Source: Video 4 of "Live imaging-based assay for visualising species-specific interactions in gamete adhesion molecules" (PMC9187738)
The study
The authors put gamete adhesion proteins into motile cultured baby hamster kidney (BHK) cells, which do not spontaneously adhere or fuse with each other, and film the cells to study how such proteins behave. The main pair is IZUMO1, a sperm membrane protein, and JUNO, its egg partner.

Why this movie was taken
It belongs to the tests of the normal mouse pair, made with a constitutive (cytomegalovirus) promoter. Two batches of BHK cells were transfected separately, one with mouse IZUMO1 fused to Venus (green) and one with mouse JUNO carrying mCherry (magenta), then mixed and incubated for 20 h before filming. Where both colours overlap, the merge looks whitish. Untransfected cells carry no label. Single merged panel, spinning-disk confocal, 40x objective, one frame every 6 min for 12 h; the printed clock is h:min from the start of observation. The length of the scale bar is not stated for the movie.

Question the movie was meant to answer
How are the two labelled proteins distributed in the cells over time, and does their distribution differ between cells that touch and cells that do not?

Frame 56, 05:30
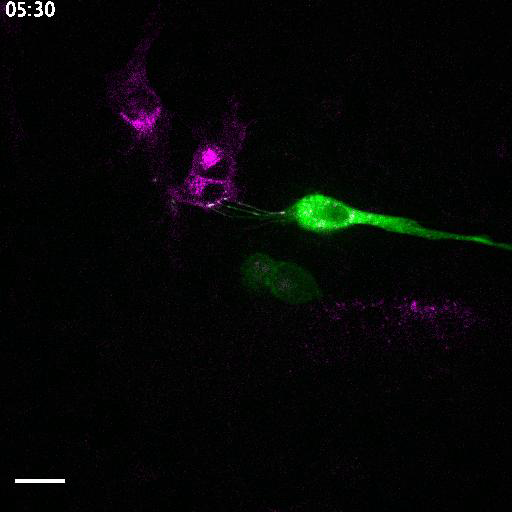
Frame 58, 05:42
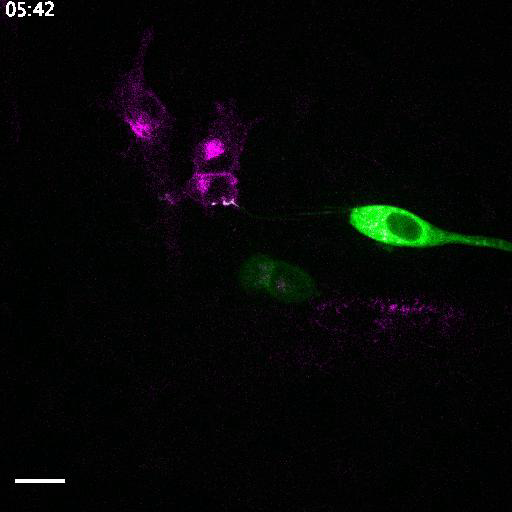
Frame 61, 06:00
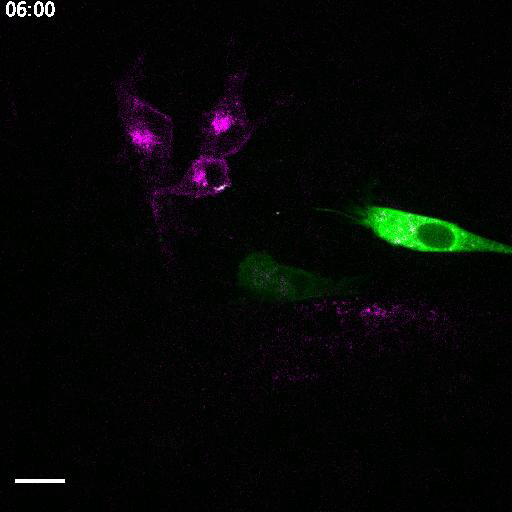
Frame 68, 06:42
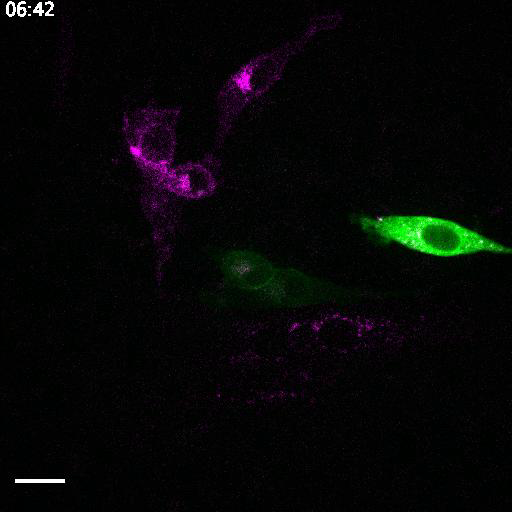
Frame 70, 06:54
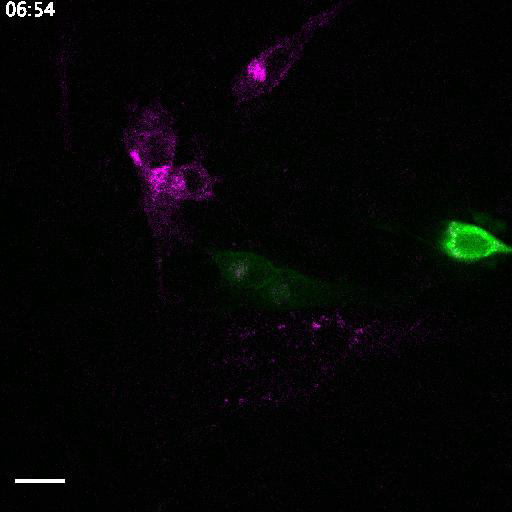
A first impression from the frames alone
After the last tether breaks, a doubly labelled speck travels to the JUNO daughter. Seen: at 06:00 an isolated speck with both labels lies in the gap, at 06:06 it is nearer the JUNO daughter, and the dense-frame notes follow it to that cell's edge by 06:18. The bound bar on that daughter shrinks and is nearly gone by 06:42. Inference: the speck is a bead on an unseen retracting thread, so the egg-side cell would collect membrane torn from its IZUMO1 partner. This failure mode, membrane breaking before the adhesion, would make the bond stronger than the tether. Sperm proteins could then reach another surface without fusion.

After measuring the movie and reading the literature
Broken cell thread leaves a two-colour speck
In one event, when the last thin thread between a cell carrying a sperm protein and a cell carrying its egg partner broke, a tiny speck with both labels appeared on the thread's line and moved in three steps towards the egg-protein cell, but the movie does not show it arriving.

What is untested comes first. The movie shows neither arrival nor uptake of the speck, nor whose membrane it is. No donor-membrane dye, z-stack, raw channel or binding-dead movie is available. The pattern was seen in 1 of 3 contact breaks in this movie and 0 of 2 other IZUMO1-JUNO movies.

The event itself is real. Two cells had been joined by several thin threads, apparently one by 05:54, faint but traceable in frame 60. Six minutes later the IZUMO1 cell has only a short stub, and an isolated speck lies on the lost thread's line. It is bright in both channels. Simulated one-colour specks kept their colour through JPEG compression, so the double label is believable.

The speck moves 16, 18 and 21 px, nearly straight, cutting its distance to the bound bar from 64.5 to 19.1 px. A dim neighbouring spot hardly moves, excluding stage drift. The first reader overstated the ending: at 06:18 it is still about 5 um outside the edge and at 06:24 it is not found. A candidate in frame 65 is probably that pre-existing spot. The bar fades from 4551 to 160 units over frames 61-71, with no gain when the speck vanishes.

Thread origin is supported by place, time and colour. Pulling by the JUNO cell is an inference: no link rises above noise. Several measurements go against a general claim. Debris here takes similar steps and runs straight in 3 of 17 windows. In frames 8-16 a small speck drifts away from the JUNO cell that had parted, and frames 75-84 give none. In Video 3 the thread appears to stay mostly with the IZUMO1 cell. Matched random walks approached as closely in 0.7-1.9% of runs, with a target chosen afterwards.

The bond may have outlasted the thread, since two-label signal remained on the JUNO cell, but the thread carried both proteins and its owner is unknown. Single-molecule work allows a strong bond without testing this.

The paper already reports transfer in 15/54 contacts, its loss in mutants, foci at detachment, and trogocytosis as a possible cause. Video 5 shows such foci within a JUNO cell's outline. VE-cadherin transfer is a known parallel. What remains new is one detailed glimpse of a thread break; Fig 1 and the supplementary pages as pictures were not opened. The interest is modest.

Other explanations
1. Unrelated debris, about 15%. For: debris drifts here with both labels. One particle in frames 1-24 takes median steps of 16.5 px, display R/G about 1.1-1.9, and 3 of its 17 four-frame windows have straightness of at least 0.88; another has R/G 0.7-1.0. Against: place and time match the break. Random walks of rms step 18-30 px approached monotonically and ended within 21 px of the bar in 0.7-1.9% of 200,000 runs; the target was chosen after seeing the track, so this is only a guide.
2. Thread remnant carried by an unseen unlabelled cell or by flow, about 30%. For: untransfected cells are invisible and no link is seen. Against: a dim speck 45-50 px away barely moved.
3. Vesicle of a retraction fibre (migrasome). Fits a bead, but one fixed to the substrate should not move 51 px; overlaps with rivals 1-2.
4. Codec or display artefact, about 3%.
5. For the bar's fading: endocytosis with Venus quenching, diffusion back into the membrane, or leaving the confocal plane. Not separable here.

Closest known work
Nearest opened: PMC9187738 (source). Same: transfer of IZUMO1 around detachment, dependent on binding, trogocytosis proposed. Left as new: one thread break with a free two-label speck moving towards the JUNO cell; no new kind of transfer.
PMC3946293 (opened, selected passages): VE-cadherin trans-endocytosis; a whole adhesion molecule bound in trans enters the neighbour with cytoplasm. Same kind of outcome, but at junctions, with uptake shown by permeabilisation staining.
PMC12381214 (opened, selected passages): human Izumo1:Juno catch bond up to 600 pN; single-molecule, no cells pulled apart.
Abstract openings only: PMC5836524 (EphB2/ephrinB1 trans-endocytosis in repulsion), PMC10718147 and PMC9786993 (migrasomes on retraction fibres), PMC3656870 (monocyte tethers anchored by alpha4beta1/VCAM-1).

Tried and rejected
Speck escaping instead of arriving: a white speck at (284,168) in frame 65 looked like the lost one, 63 px away. A dim spot was already near (280-286,155-165) in frames 56-64 and one stays nearby afterwards, so it is probably separate; its brightening at frame 65 is unexplained.
White colour as codec artefact: unlikely by simulation.
Stage drift: rejected by the dim static spot; phase correlation in the lower-right box instead gives 2-10 px per frame, attributed to moving cells there.
Visible link: none above noise.
Other breaks in this movie, both against generality: in frames 8-16 a left JUNO cell parts and a small speck, R/G 0.7-1.0 in frames 13-15, drifts right and down, away from that JUNO cell; in frames 75-84 another contact parts with no clear speck.
Magenta puncta on the departed IZUMO1 cell's edge in frames 66-68 hint at JUNO going the other way, against a one-way reading; not traced to the stub, so not claimed.

